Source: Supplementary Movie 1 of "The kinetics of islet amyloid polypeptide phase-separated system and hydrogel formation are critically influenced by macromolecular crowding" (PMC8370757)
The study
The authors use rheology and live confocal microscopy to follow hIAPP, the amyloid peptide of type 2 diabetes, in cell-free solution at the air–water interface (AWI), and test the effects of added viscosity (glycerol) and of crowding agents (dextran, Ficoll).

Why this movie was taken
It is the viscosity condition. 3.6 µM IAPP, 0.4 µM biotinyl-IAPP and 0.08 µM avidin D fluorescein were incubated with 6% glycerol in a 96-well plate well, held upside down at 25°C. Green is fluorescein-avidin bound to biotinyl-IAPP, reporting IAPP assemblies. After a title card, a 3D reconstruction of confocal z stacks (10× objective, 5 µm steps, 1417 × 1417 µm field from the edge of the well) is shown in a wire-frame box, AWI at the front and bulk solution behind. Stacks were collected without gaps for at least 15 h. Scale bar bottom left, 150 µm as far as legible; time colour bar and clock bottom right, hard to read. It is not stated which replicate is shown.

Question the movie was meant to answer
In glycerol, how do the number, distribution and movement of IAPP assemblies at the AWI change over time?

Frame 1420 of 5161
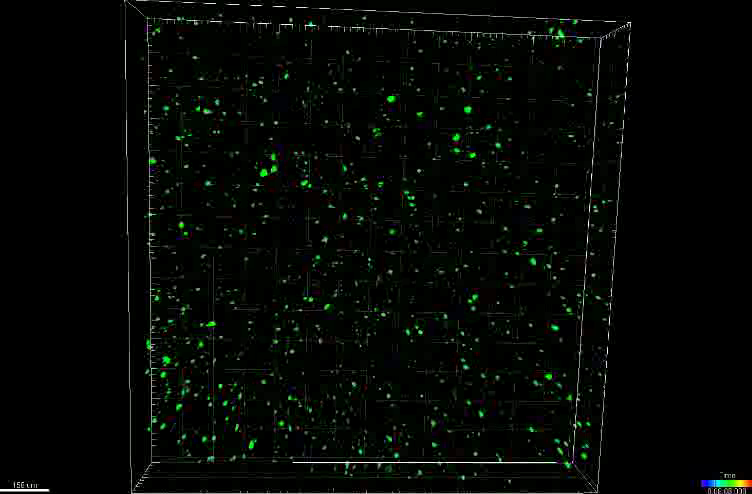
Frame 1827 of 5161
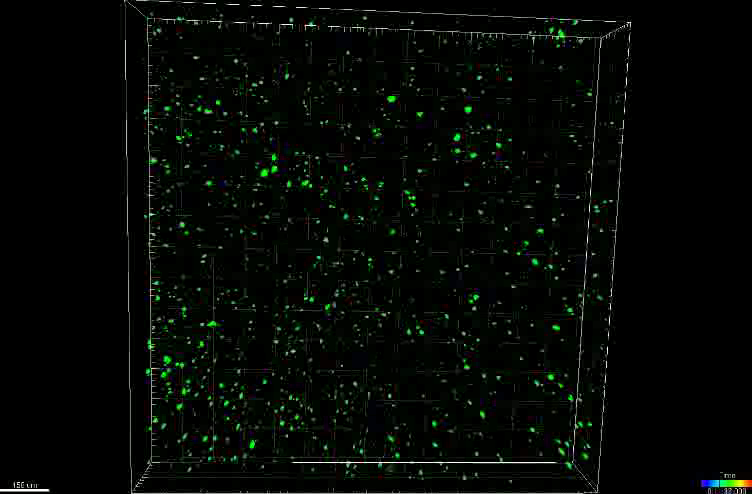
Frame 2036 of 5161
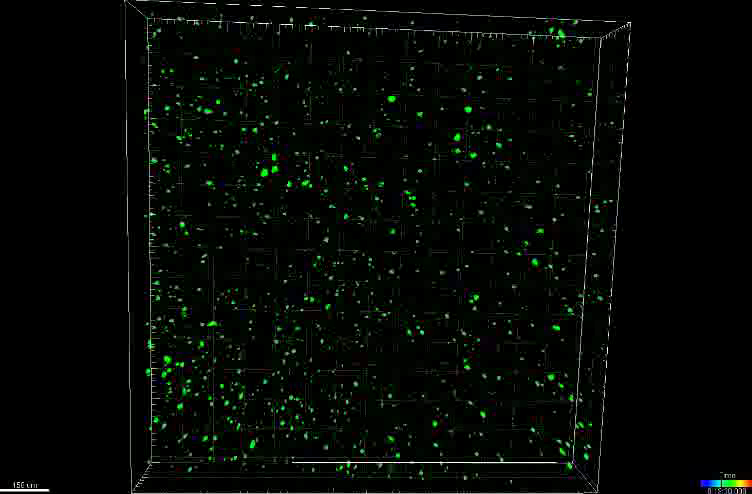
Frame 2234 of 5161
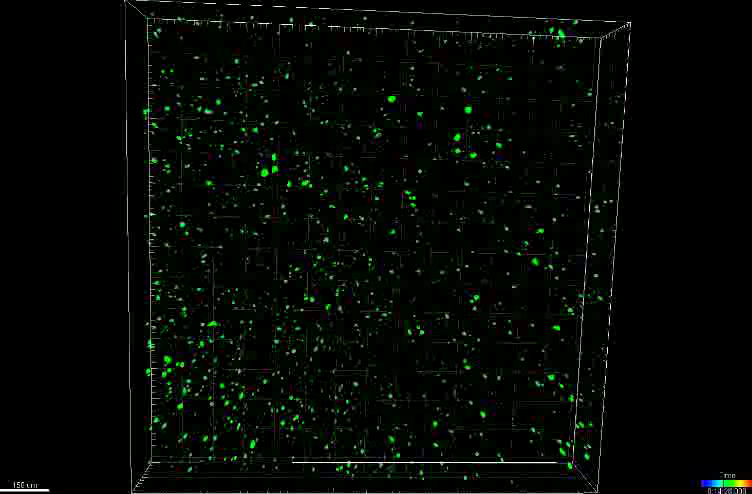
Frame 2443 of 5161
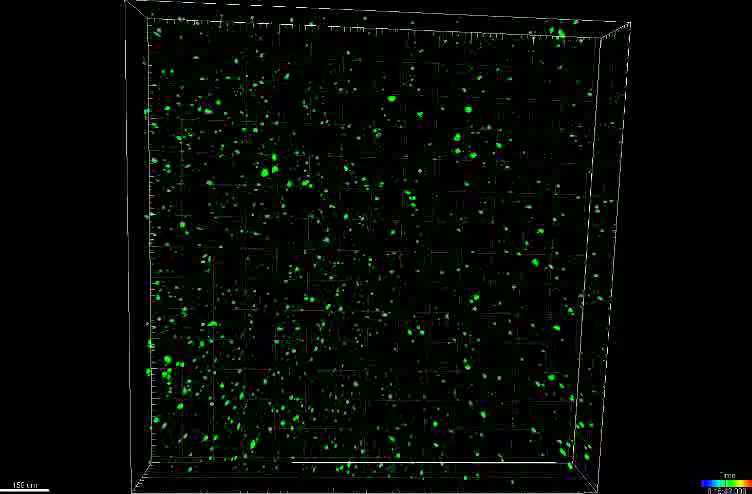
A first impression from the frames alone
Small IAPP foci become strongly lopsided while the large bodies of both halves stay put. Seen: the field is fairly evenly dotted near 1041. By 3247-4170 the crowded side and middle are dense with small foci, while the sparse third has lost about a sixth of its foci and keeps its large bodies. The difference therefore lies mainly in the small foci. Inference: supply may be uneven (flow, settling on a sloping meniscus); the sparse side may lose or bleach small assemblies that are no longer replenished; or the interface may leave the imaged depth there. A uniformly nucleating interface does not predict this, and the background does not mention it.

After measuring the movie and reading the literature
Amyloid specks keep arriving on one side only
In one glycerol movie, after the amyloid layer at the air–water surface had nearly stopped moving, 340 of 353 newly visible specks appeared on one side and in the middle and only 13 in the remaining third, so the lopsided pattern came from uneven late appearance rather than from specks moving across or mostly vanishing.

First, what could not be tested. Only one glycerol movie is available, the raw depth stacks are not, and no other movie clearly repeats the pattern (0 of 3). The cause is therefore inferred.

The lopsidedness is real. Bright peaks in equal thirds go from 174, 156 and 145 near frame 1045 to 386, 260 and 121 at 4168, with two stricter thresholds agreeing. Two parts of the first reading need correcting. Large objects also multiply on the crowded side, 22 to 54, against 19 to 15 on the sparse side. And the sparse side's loss of about a sixth is mostly fading: only 11 right-side foci disappear outright over four windows, but the median brightness falls to 0.86 and 23% of its foci fall below 0.6 of their starting brightness, against 1% on the left.

How does the contrast arise? The whole field drifts together early and nearly stops by frame 1100. After that, 211 new foci appear on the left, 129 in the middle and 13 on the right, so 340 of 353 lie in two thirds of the field. Collapse towards the crowded side would need contraction. A fit to 176-215 matched foci gives instead a slight expansion, 0.1-0.3%, while artificial contractions of 1% and 3% were detected. The margin of the receiving region is fairly sharp, about 55% across, and stays in the same columns. New foci are not unusually close to old ones.

Uneven late supply from the bulk, perhaps along a sloped interface at the well edge, is my leading cause at about 0.45. Edge strips suggest a tilted layer, and Methods place the field at the well edge. The strongest rival is a change in focus or sampled depth, about 0.3: fading and a falling background are confined to the sparse side, and a sharp margin is not what a smooth slope predicts. Depth-resolved counts would decide.

The source already plots the pattern. Figure 2A has two of three glycerol replicates with a dense side late, and the movie resembles replicate 2 turned by 180 degrees. Figure 6A shows the same in maximum projections with a massed network. The text speaks of differing distributions between replicates and of clusters that collapsed into one large mass. In this movie collapse is not what happens after frame 1100; whether Figure 6A is this recording is unproven. Two of three Ficoll replicates also have a denser side, so glycerol need not be the cause.

The finding is thus plotted in the source and plausibly geometric. What may be new is modest: the late contrast comes from foci appearing in place.

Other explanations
1. Right part slowly leaves focus or sampled depth, or left part enters it: about 0.3. For: fading confined to the right (23% of foci below 0.6; 0.86 median), dim background falling 4.82 to 3.97 right but rising 4.43 to 6.46 left, sharp margin. Against: right large bodies stay visible and fixed. Maximum projections do not exclude it, because they only cover the depth acquired.
2. Loss or bleaching on the sparse side as the main cause: about 0.1. For: the fading. Against: gain of 211 + 129 dwarfs 11 lost on the right; uniform illumination should bleach both sides. Probably contributes to the one-sixth fall.
3. Collapse or compaction towards the crowded side: about 0.03 in this movie after frame 1100. For: the source describes glycerol clusters as collapsing, and its network plot is massed on one side. Against: strain +0.1 to +0.3%, with control contractions detected.
4. Local seeding by existing foci: about 0.1. Against: new foci are no closer to old (median 10.0 px; null 9.7-11.4). Not a strong test in projection.
5. Rendering or compression artefact: about 0.05. Against: three thresholds agree and published projections agree.

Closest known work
Nearest opened: PMC8370757, the source itself. Same: plots the one-sided density in glycerol. Differs: describes it as collapse and as differences between replicates; left as new are the counts by side and the absence of contraction in this movie. PMC4989184 (opened by keyword): IAPP gels at the air–water interface and in bulk; tensiometry, rheology and electron microscopy, no map of foci. Not opened, abstract openings only: PMC9536018, evaporating water–glycerol droplets depositing a Marangoni ring; PMC10355138, spatially uneven dynamics in compacting colloidal gels. The authors' earlier phase-separation paper (their ref 29), likely the closest, was not found in the open search, so it remains unchecked.

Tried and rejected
Transport or contraction towards the crowded side (rejected, checks, with control). Loss on the sparse side as main cause (rejected), though fading there is real. Small-foci-only effect (rejected). Clustering of new foci near old (not found). First cut-off test contaminated by box lines and compression blocks, replaced by strip counts. First counts in other movies contaminated by grid lines; masked version still unreliable for movie 3. Not possible here: depth-resolved counts. Clock not legible enough for absolute times.

